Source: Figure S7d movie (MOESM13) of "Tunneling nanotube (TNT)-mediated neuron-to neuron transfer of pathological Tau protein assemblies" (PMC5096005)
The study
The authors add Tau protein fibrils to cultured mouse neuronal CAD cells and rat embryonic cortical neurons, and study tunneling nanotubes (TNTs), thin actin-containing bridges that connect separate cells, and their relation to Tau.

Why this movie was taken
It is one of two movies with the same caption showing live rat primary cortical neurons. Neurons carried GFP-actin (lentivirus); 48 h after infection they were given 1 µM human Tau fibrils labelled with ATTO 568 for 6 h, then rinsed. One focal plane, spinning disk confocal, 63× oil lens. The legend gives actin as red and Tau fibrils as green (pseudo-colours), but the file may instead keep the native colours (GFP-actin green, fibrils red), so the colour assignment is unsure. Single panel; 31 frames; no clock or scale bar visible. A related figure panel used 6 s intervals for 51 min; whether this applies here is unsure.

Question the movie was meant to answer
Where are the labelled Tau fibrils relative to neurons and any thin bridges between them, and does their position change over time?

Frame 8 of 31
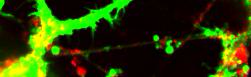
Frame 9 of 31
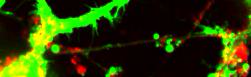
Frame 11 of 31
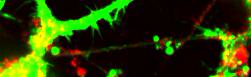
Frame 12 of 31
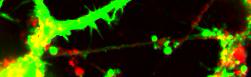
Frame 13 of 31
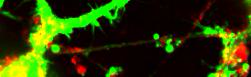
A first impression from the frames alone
A passing actin packet precedes release and faster travel of Tau in the same bridge segment. The frames show an actin packet leaving the fixed swelling at about frame 7, sliding toward the right neuron and fading by about frames 12-13. The Tau spot halts among the mid-bridge bodies over nearly the same interval (about 10-14). It then leaves and crosses the stretch the packet had just moved along, faster than before. Work on young neurons links actin waves along neurites to changes in transport behind the wave [PMC4805541]. My inference is that the packet could have remodelled the process (width, tracks or cortical actin) so that waiting cargo could pass. The notes report the opposite directions and the pause but not this order in time. It is one event, so coincidence is the main alternative.

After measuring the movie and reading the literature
Actin packet and Tau release: one coincidence
In one event on one bridge between neurons, a small clump of actin slides a short way while a Tau particle waits elsewhere and then runs on; the order is real, but the clump stops far from the waiting Tau, and nothing measured links the two.

Cause could not be tested: there is one packet, one Tau run and one bridge. The tests needed (many bridges, perturbing packets, a membrane marker, a second primary-neuron event) are not possible with these files.

What is seen: after removing frame jitter, a green actin packet leaves a fixed swelling at x=100 at frame 7, reaches x=113 at frame 12 and fades by frame 14. The Tau spot, clearer in the companion Tau-only movie of the same event, arrives from the right at about 5 px per frame, sits at x=166-168 in frames 10-14, and reaches x=83 by frame 23 at 8.4 px per frame on average. So the order in time is as the first reader wrote.

The geometry does not fit. The packet travels about 3 µm and ends more than 50 px from the waiting Tau. On strong points alone, Tau then moves from 166 to 137 in four frames and from 134 to 120 in one, all on bridge the packet never touched. It enters the packet's stretch about nine frames after the packet faded. Random placement gives such a release 14% of the time.

Two measurements lean the other way. The bridge in the packet's path becomes slightly wider, 1.35 to 1.44 px (p=0.008, uncorrected). But an equal rise appears at x=86-96, where the packet did not go, smaller ones further right, and the departure site narrows; a slight focus or tension change would do this. And weak green bumps lie beside Tau in its second slow phase, so that phase is not a clean packet-free control. In the one independent two-colour movie, in CAD cells, one Tau pause occurs without a separately identified packet.

The simplest account is stop-and-go transport held at a crowded actin-rich site, as known for lysosomes at dendritic actin patches (PMC6669925), beside an unrelated small actin excursion like the blobs of fly dendrites (PMC6168249). The cited wave work (PMC4805541) concerns large waves with transport in and behind them.

The source paper shows this Tau run in Fig. 6b and MOESM15; the passages read do not discuss the halt, the speed change or the packet. Figs 5, 7 and S5 show other material, and S7d-f could not be displayed. Remaining weak points are compressed video, an uncertain interval, and a Tau link through frames 15-17 that could join two particles. I put a causal link at about 5%.

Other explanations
1) Packet remodels the process and frees Tau (about 5%). For: order in time; small width rise in its path. Against: distance; equal width rise at x=86-96 outside its path and narrowing at its departure site; Tau is fast before reaching its path; PMC4805541 concerns large growth-cone-like anterograde waves with transport in and behind them.
2) Shared cause, such as tension or focus change along the process (about 12%). For: weak width rises in 4 of 6 segments, a slow rightward drift of a speckle x 118 to 126. Against: narrowing at 97-105, no change at 136-145, no step in the speckle at f7-15. A slight focus change would also explain the widths.
3) Two Tau particles, one stopping and another leaving (about 20%; a question about the Tau half that cuts across the others). For: unresolved f15, weak f16-17, a static Tau-rich stretch near x=135, weak extra maxima in f14-18. Against: the held spot vanishes as a moving one appears; the authors link them.
4) Packet is an artefact (under 3%): against, z above 6 for three frames after drift correction.
5) The green bumps beside Tau at f15-18 are channel bleed or chroma compression, or actin carried with Tau: not separable here.

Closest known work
Nearest for the halt: PMC6669925 (opened, passages): lysosomes stall at dendritic F-actin patches, LatA shortens pauses; same kind of event, differs in cargo and process. Nearest for the claimed mechanism: PMC4805541 (opened, passages): actin waves of 2-3 µm/min widen neurites and raise transport in and behind them; here the excursion is about 3 µm, cargo comes from the opposite side, and widening is not specific to its path. PMC6168249 (opened, passages): actin blobs move both ways in fly dendrites at about 1.4 µm/min; like the packet, no cargo link in passages read. PMC5096005 (source, opened): same Tau run; packet not discussed. PMC7105375 (abstract only): actomyosin sets axon diameter. Left as new: only the single coincidence in time.

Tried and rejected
Drift as source of motion: removed, tracks persist. Packet as noise: z above 6. My first statement that there was no measurable widening was too strong: a check finds a small rise in the path (p=0.008), matched outside it. My first statement that Tau's second slow phase had no actin near it was also too strong: weak green bumps at f15-18. Repeat in CAD cells: one spot slows at f25-29 and resumes; actin signal there largely rides with Tau, so this is weak evidence. Searches for actin waves freeing stalled cargo in neurites or nanotubes returned no such case.

